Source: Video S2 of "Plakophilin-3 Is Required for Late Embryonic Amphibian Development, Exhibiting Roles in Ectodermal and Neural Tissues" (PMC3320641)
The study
Plakophilin-3 (Pkp3) is a catenin-family protein known mainly from desmosomes, the junctions that hold cells together in mechanically stressed tissues. The authors inject frog embryos with antisense morpholinos, which block translation of Pkp3 mRNA, and examine how the embryos develop.

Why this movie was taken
It is part of a brief look at the heart, chosen as another tissue that depends on desmosomes. It shows a living tadpole-stage animal injected with two Pkp3 morpholinos, MO 1 and MO 3, 20 ng each. A companion movie shows a tadpole given 40 ng of a standard control morpholino at the one-cell stage. This is a single greyscale view with no fluorescent marker described; the printed label reads "MOs 1&3 50X". There are 60 frames; the frame interval, exact stage and scale are not given, and no clock or scale bar is visible in the frames supplied.

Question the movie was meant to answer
What do the size and beating of the heart look like in a living tadpole injected with Pkp3 morpholinos, compared with a control?

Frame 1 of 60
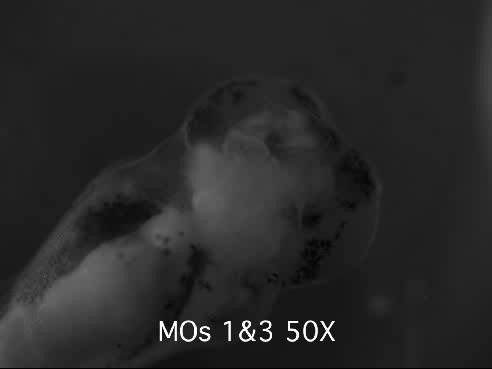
The system is a tadpole heart, a muscular pump lying ventrally between the head and the yolk-rich gut. In *Xenopus*, the heart tube loops and forms atria, a single ventricle and an outflow tract. Its cardiomyocytes contract in rhythm, with gap junctions passing the excitation from cell to cell, while adherens junctions and desmosomes carry the pull of each beat. Plakophilins help anchor desmosomal cadherins to desmoplakin and intermediate filaments. In mammals, heart muscle uses plakophilin-2 and lacks plakophilin-3 (PMC2879962), so an effect of Pkp3 loss would mean either that frog heart muscle differs or that the heart suffers indirectly. The morpholinos should reduce Pkp3 throughout the cells that inherited them, so a defect need not originate in heart muscle.

Here the animal has formed a head with scattered melanophores, and its trunk still holds a pale, opaque mass, probably yolky gut. Thin, translucent skin spans a recess beside the gut, where a dark patch is probably pigment. A small bright, rounded bulge marks the rear of the pale head tissue, just in front of a knob of gut. This is where a tadpole heart should sit, so the bulge is the best candidate, though one still frame cannot show whether it beats.

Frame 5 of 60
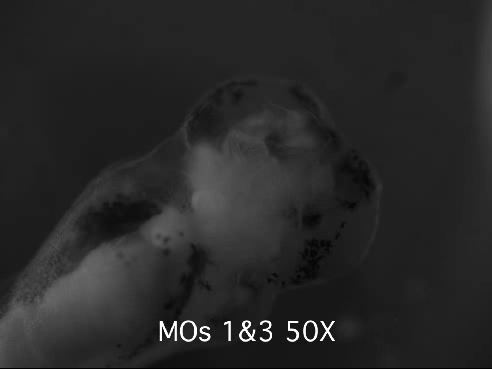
The heart is beating, weakly but visibly, at the rounded bulge on the rear of the pale head tissue. Its gut-facing edge draws in toward the head in the first frames and has moved out again toward the gut by the end, as a chamber does when it contracts and refills. The movement is tiny, a small fraction of the bulge's width, and it stays local: the gut knob, the dark patch and the surrounding melanophores do not move with it. One cycle does not yet establish a rhythm.

The tadpole's body holds still, so swimming muscle is quiet or the animal is anaesthetised. A blurred particle in the water drifts steadily from beside the head toward the trunk. In *Xenopus*, multiciliated epidermal cells drive head-to-tail flow, which could explain this, though a current in the bath could too.

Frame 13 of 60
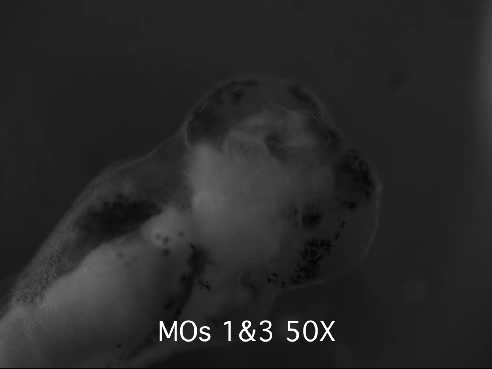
The heart repeats its beat, so this is a rhythm and not a single twitch. From its filled position the bulge's gut-facing edge draws in by frame 7, fills outward by frames 10 to 11 and is drawn in again by frame 13. With the earlier contraction near frame 2, beats come five to six frames apart. The edge goes in over about two frames and comes out over about three, which fits a brisk contraction followed by slower filling. Without a frame interval this cannot be turned into beats per minute.

The gut, its melanophores and the streaked, pale sheet in the head show no matching cycle, which rules out whole-body movement and argues against image noise. The excursion is small, as expected of a weak or small heart or of one partly buried in opaque tissue; only a control can separate these.

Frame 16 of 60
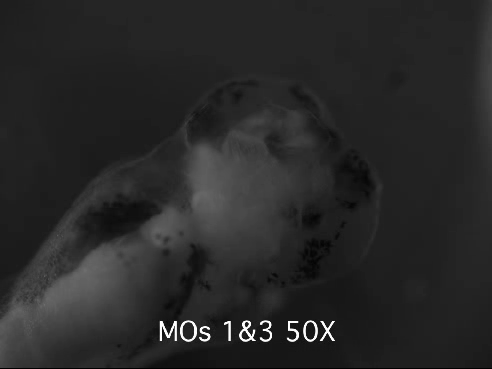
The heart is refilling. After the contraction at frame 13, the bulge's gut-facing edge moves outward a little in each frame, so its bright rim advances toward the gut and grows crisper. This gradual return over several frames contrasts with the quicker inward stroke, as expected when muscle relaxes and blood flows back in. The streaked sheet in the head does not follow it.

An out-of-focus pale particle in the water drifts toward the body margin behind the head. It does not pulse with the heart, so it is carried by outside water. Epidermal cilia could be drawing it in, though a bath current remains possible. Melanophores and gut hold still, so the body is quiet. Whether this beat is slower or weaker than normal still needs the control.

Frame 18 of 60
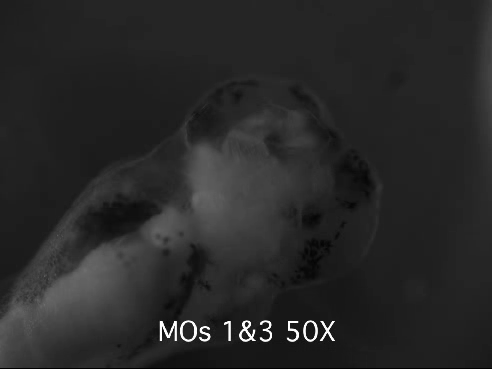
The heart reaches full filling at frame 17 and begins its next contraction at frame 18. The upper part of the bulge's edge stands farthest toward the gut and then starts to withdraw, while the part nearer the pigment strip is already drawn in. Neighbouring parts of the wall therefore move out of step. This could be a single chamber shifting as it squeezes, or two chambers alternating as atria and ventricle do; the chambers are too indistinct to tell.

The pale particle now crosses the body margin behind the head and veils melanophores briefly, so those pigment changes are not heart motion. A smaller companion and a faint strand farther back travel with it at nearly constant spacing, so the water is moving as a body across this region. Cilia or a bath current could drive that. Another blurred disc farther out stays fixed and is probably stuck to the dish, so it says nothing about the flow.

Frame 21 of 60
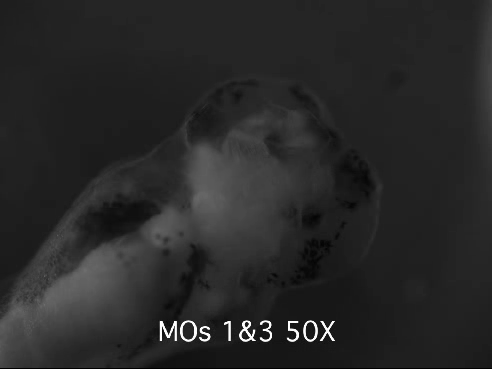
The heart contracts again. The bulge's gut-facing edge draws in through frame 19, is farthest in at frame 20 and starts outward at frame 21, seven frames after the previous contraction. With earlier spacings of five and six frames, the rhythm is roughly regular. The inward stroke is again small, while the head sheet and gut knob keep their places.

Water continues to carry the pale particle over the skin, from the body margin behind the head toward the trunk, but not at an even pace: it slows at first and then speeds up, and its companion does the same. The melanophores it veiled show again, confirming that their change was not tissue movement. The direction fits flow driven by multiciliated epidermal cells, as known in *Xenopus*. However, knocking down Pkp3 roughly halved such flow in other work (PMC12155070), so cilia may be weak here, and a current in the bath is at least as likely.

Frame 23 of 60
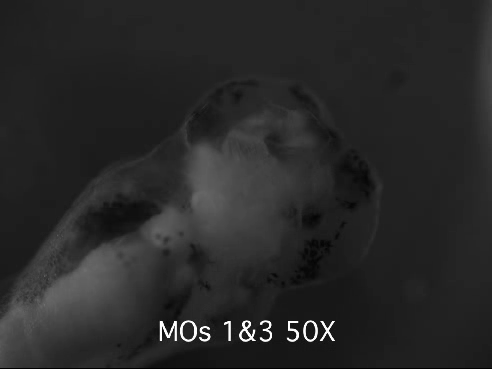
The heart refills. The bulge's gut-facing edge moves outward from frame 21 to 23, so its outline becomes rounder and crisper, and the chamber is close to full by the end. This is the relaxation half of the beat that contracted at frame 20. The gut knob and streaked sheet hold still.

Water flow over the skin makes the larger change. The pale particle veils a small branched melanophore between head and gut, then moves on to veil the dark pigment strip beside the gut while the first melanophore reappears. Those cells therefore have not dispersed or aggregated their pigment.

The path now bends across the trunk instead of along it. Cilia could still drive this flow, with the body's contours bending it, but a bath current fits equally well.

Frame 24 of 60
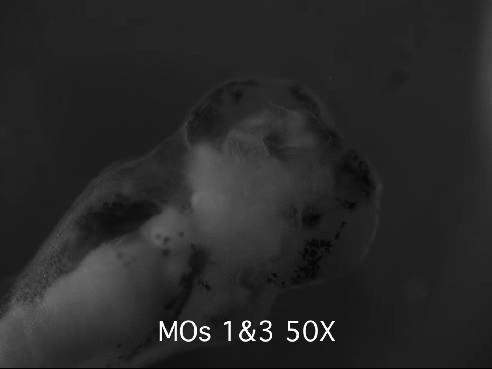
The heart stands near full filling at the turn of its cycle. Between these two frames the bulge's gut-facing edge scarcely moves, with at most a slight inward start. A pause at this position is what a relaxed, filled chamber shows before the next contraction, and it follows the filling seen just before.

The pigment strip between head and gut now looks dark and continuous where it was interrupted one frame ago. Its melanophores have probably not moved or spread their pigment: in *Xenopus*, pigment dispersion usually takes minutes, and the pale particle that veiled the strip has shifted onto the neighbouring gut side, where a faint haze remains. Water is therefore still carrying it across the trunk. This supports the earlier veiling explanation, but does not separate ciliary flow from a bath current.

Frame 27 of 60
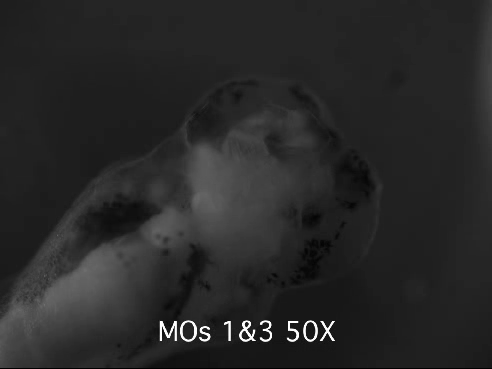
The heart contracts once more: the bulge's gut-facing edge draws in through frames 25 and 26 and begins to ease outward at frame 27. This contraction comes six frames after the last, so the rhythm holds.

A rounded pale haze also appears in the translucent recess beside the dark patch, but it is not a heart chamber. The drifting particle explains it better: it first dims the lowest melanophore beneath the gut knob, which then darkens again, and the haze next appears beyond the knob, in line with the earlier track. The particle is hard to follow over the pale knob itself. Water therefore continues to flow across the trunk, from the gut side over the knob. Neither ciliary drive nor a bath current is excluded.

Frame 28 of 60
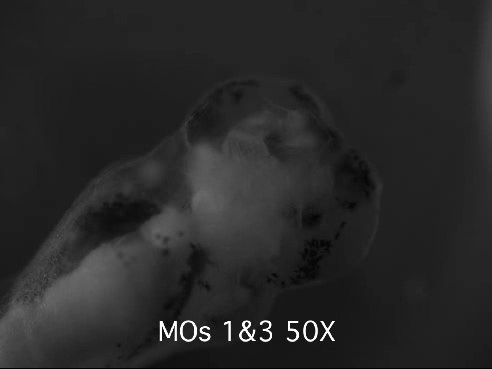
The heart is relaxing after its contraction at frame 26. The bulge's gut-facing edge has eased a little farther toward the gut, so it looks rounder and more completely outlined, while the gut knob and melanophores hold still.

The haze beside the dark patch is a different matter: it has moved intact through the translucent recess toward the body margin, away from the gut knob, and the near end of the dark patch looks slightly darker where it has cleared. A heart chamber swells and shrinks roughly in place, as the bulge does, so this continued travel identifies the drifting particle, still carried by water across the trunk. Ciliary drive and a bath current remain equally possible. A fainter pale patch nearby holds its position, so it is probably tissue or a separate object.

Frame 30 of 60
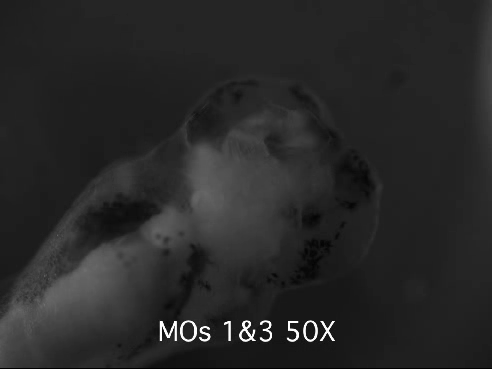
The heart refills fully. The bulge's gut-facing edge advances toward the gut in each of these frames and stands farthest out at frame 30, giving the broad, rounded outline of a relaxed chamber. This is the second half of the beat that contracted at frame 26, and filling has taken about four frames, against about three for the preceding inward stroke. The gut, its knob and the melanophores hold still.

The drifting haze keeps moving toward the body margin and now overlaps the stationary pale patch. Its failure to return further supports a particle carried by water. Whether the heart's size or pace is abnormal still needs the control.

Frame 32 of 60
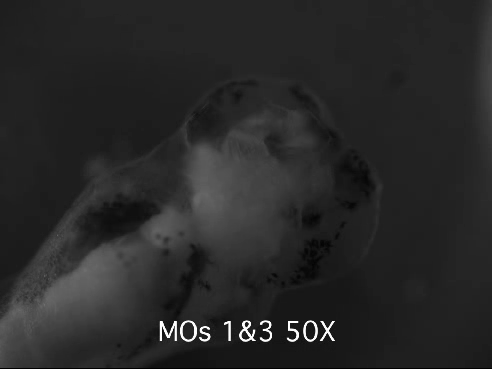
The heart contracts again. From its full position at frame 30, the bulge's gut-facing edge draws in through frame 31 and reaches its innermost point at frame 32, leaving a smaller, less distinct cap. This contraction comes six frames after the one at frame 26, in step with the rhythm so far. The inward stroke takes two frames, again quicker than the filling before it, while the gut, knob and melanophores hold still.

The haze is now settled as a particle in the water: it crosses the body margin and ends at the outside of the animal, which no heart chamber could do. The pale patch it overlapped remains in the recess, so that is separate, probably tissue. The outward path does not tell ciliary flow from a bath current.

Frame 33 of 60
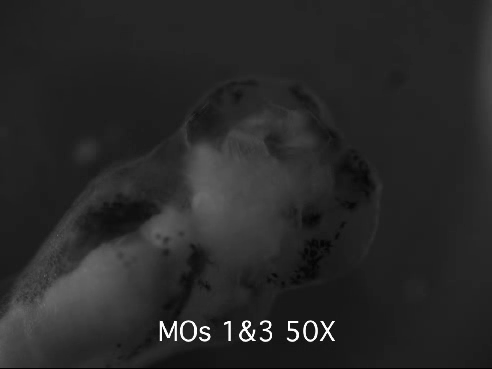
The heart is at the end of its contraction. The bulge's gut-facing edge stays close to its innermost position, so outward filling has scarcely begun. This brief hold at the contracted end is expected before muscle relaxes, and one frame is too short to show the refill. The gut knob, its melanophores and the surrounding skin hold still.

The drifting particle is now in open water, clear of the body margin. It is moving away from the skin in this view, so flow here is not simply hugging the body surface. That slightly favours a bath current, though cilia can also set nearby water circulating.

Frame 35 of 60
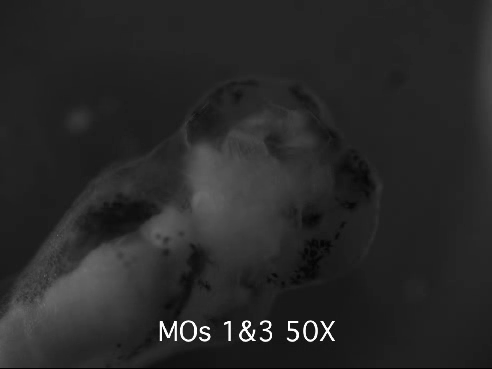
The heart refills after its contraction at frame 32. The bulge's gut-facing edge moves gradually outward through these frames, so the bulge grows broader and rounder without yet reaching its full position. No new contraction is due: beats have come about six frames apart, so the rhythm is undisturbed. Faint dark mottling in the cleft between the bulge and the gut knob looks a little plainer at the end. It could be pigment that the moving wall nudges.

Water carries the particle farther from the skin without pulsing in time with the heart. The flow thus shows no sign of being driven by heartbeat or body movement.

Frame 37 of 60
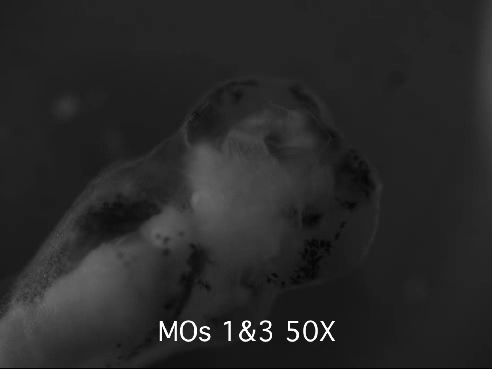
The heart completes its filling and turns. The bulge's gut-facing edge stands farthest toward the gut at frame 36, with a crisp bright rim, and has begun to draw back at frame 37. The sharp, round outline is therefore the filled chamber, pressed against the cleft beside the gut, and not a contracted one. The gut knob and melanophores do not move with it.

Water still carries the pale particle away from the animal, and a second, much fainter haze emerges past the skin behind the head. It appears to be the strand that has trailed the particle across the animal, now visible against dark water. The outflow thus covers a wider region than one particle's path. Epidermal cilia could feed such an outflow, but a bath current would look the same.

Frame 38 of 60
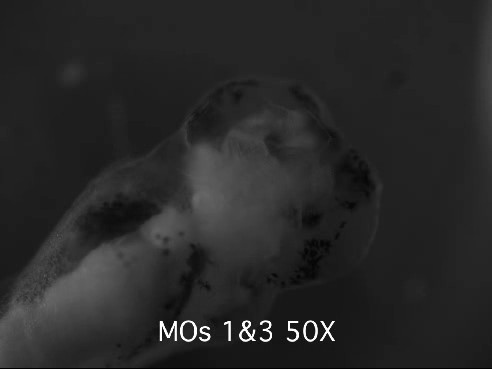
The heart is contracting. In this one frame the bulge's gut-facing edge moves clearly inward toward the head, and its bright rim becomes softer, as the filled chamber of frame 36 empties. The gut knob, its melanophores and the streaked head sheet hold still, so the movement belongs to the bulge.

Water carries the pale particle farther from the skin and slightly headward, in a larger step than just before. The fainter strand nearer the body moves along much the same direction, supporting a shared flow that varies in speed. In *Xenopus*, epidermal cilia usually drive water tailward along the skin, so this course would have to be a return eddy if cilia power it; a bath current is the simpler explanation.

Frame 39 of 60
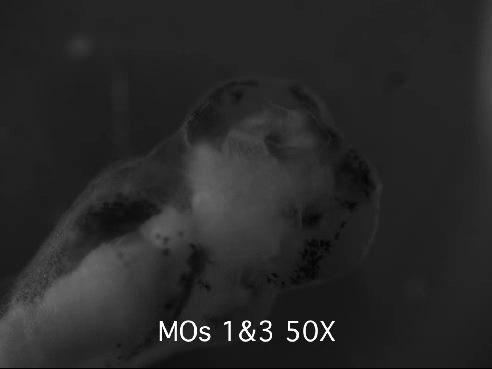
The heart completes the contraction. The bulge's gut-facing edge draws in to its innermost position, leaving a smaller knob, while the gut knob, its melanophores and the streaked head sheet hold still. This contraction follows the last by seven frames. From full at frame 36 to contracted at frame 39 took three frames in one direction, so the beat is sampled well enough to follow and not merely flickering between two shapes.

Water carries the pale particle farther outward and headward. The fainter strand near the skin also extends outward, roughly parallel, though its shape is too blurred to measure. This agrees with a shared flow, and a bath current remains simpler than a cilia-driven return eddy.

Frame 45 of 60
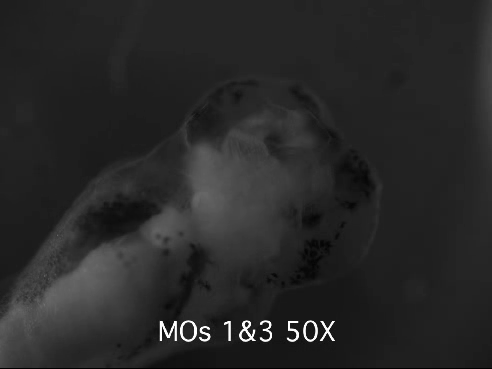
The heart goes through another full beat. From contraction at frame 39 the bulge's gut-facing edge moves out to its filled position at frame 42, draws in by frame 44 and is just starting outward at frame 45. This is one of the shorter intervals, five frames, so the rhythm is fairly regular with some variation in spacing, which single-frame sampling alone could produce. The head sheet and gut knob do not follow the cycle.

Water continues to flow outward past the quiet animal. The pale particle leaves the field, and the fainter haze follows as a narrow, bending strand whose near end moves clear of the skin; it is probably shed mucus or debris. A third faint patch farther tailward drifts the same way, so the flow is broad. This fits a bath current, with a cilia-driven eddy still possible.

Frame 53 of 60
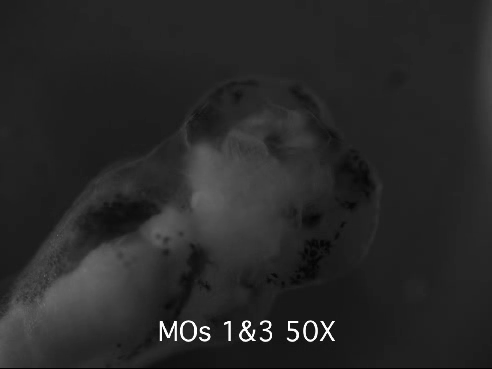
The heart beats again within these frames. The bulge's gut-facing edge reaches its filled position at frames 47 to 48, draws in to a contraction at frame 50, and is full again by frame 53, where the rim looks crisp. That is nine contractions so far at an average of six frames, with no missed beat. The streaked head sheet shows no change at this rhythm, so its small variations are not a pull from the heart.

Water carries the strand and the patch farther tailward out of the field on nearly parallel paths, while the gut, melanophores and skin outline hold still. Objects moving together this far from the skin suggest bulk flow, since cilia-driven flow should weaken with distance from the epidermis. That further favours a bath current, although the objects' depths are unknown and a large cilia-fed eddy is not excluded.

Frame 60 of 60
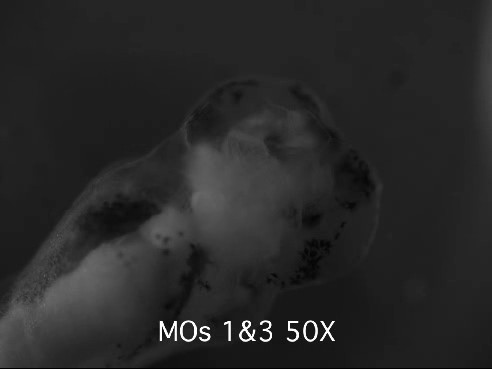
The heart makes one more full beat, contracting at frame 56 and refilling by frame 60. The bulge's gut-facing edge starts full, draws in over about two frames and moves out over the next four. The gut knob and melanophores hold still, which rules out whole-body movement.

Across the movie, the bulge contracts ten times, every five to seven frames and about every six on average, with contraction usually quicker than filling. The rhythm is therefore steady and the muscle still coordinated enough to pump visibly after Pkp3 knockdown. What stands out is how small the moving area and the stroke are: the edge travels only a few percent of the bulge's visible width. That could mean a small or weakly contracting heart, or one mostly hidden by opaque tissue. Whether its pace is slow needs the control.

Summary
The tadpole heart beats throughout, at a rounded bulge on the rear of the pale head tissue, just in front of the gut. Its gut-facing edge draws toward the head and returns ten times, at frames 2, 7, 13, 20, 26, 32, 39, 44, 50 and 56. Contraction takes about two frames and filling three to four, as expected of muscle that shortens briskly and relaxes more slowly. Gut, melanophores and the streaked head sheet show no such cycle, so this is neither body movement nor compression. The stroke is only a few percent of the bulge's visible width. Meanwhile water carried a particle, with a smaller companion and a trailing strand, over the skin from about frame 17, past the body margin by 32 and out of the field by 42; the strand and another patch had followed by 53.

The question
The morphant heart is beating regularly, but it looks small and its pace looks slow. In the control movie, two neighbouring parts of the heart fill and empty alternately, about once every two frames, close to the limit of what the frames can resolve. If both movies use the same frame interval, which is not stated, the morphant beats at roughly a third of the control's rate. Both labels read 50X. The control heart spans about 50 by 45 pixels, against roughly 34 by 24 for the visible morphant bulge, so it is perhaps three-fifths as wide. Pale tissue may hide part of the morphant heart, and the two animals are seen from different angles, so the size is a lower bound. The control's wall also travels about twice as far where its motion is clearest. One animal of each kind cannot prove that Pkp3 loss is the cause. Mammalian heart muscle lacks plakophilin-3 and relies on plakophilin-2 (PMC2879962), so a direct role would be a difference in frogs; an indirect effect through general poor development is the alternative.

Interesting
1. The beat is slow but steady. Weak desmosomes alone might be expected to reduce force more than pace, so the slow rhythm may point to delayed development, temperature or anaesthetic. Confidence is low. Timed high-speed video of many stage-matched morphants and controls, calcium imaging and rescue with morpholino-resistant Pkp3 mRNA would separate these.

2. Translucent skin stands away from the trunk between head and gut throughout. Fluid may have collected there; in *Xenopus*, oedema develops beyond stage 41 when the heart fails (PMC4990356). A leaky epidermis, kidney failure or normal anatomy would also fit. Confidence is low. Dye-permeability tests and sections would help.

3. Separate objects drift together over the skin and well out into the water, and change speed and direction together. A bath current is likelier than cilia, with moderate confidence, especially since Pkp3 knockdown roughly halved cilia-driven flow in *Xenopus* (PMC12155070). Beads tracked in still water, with cilia staining, would test whether cilia contribute here.

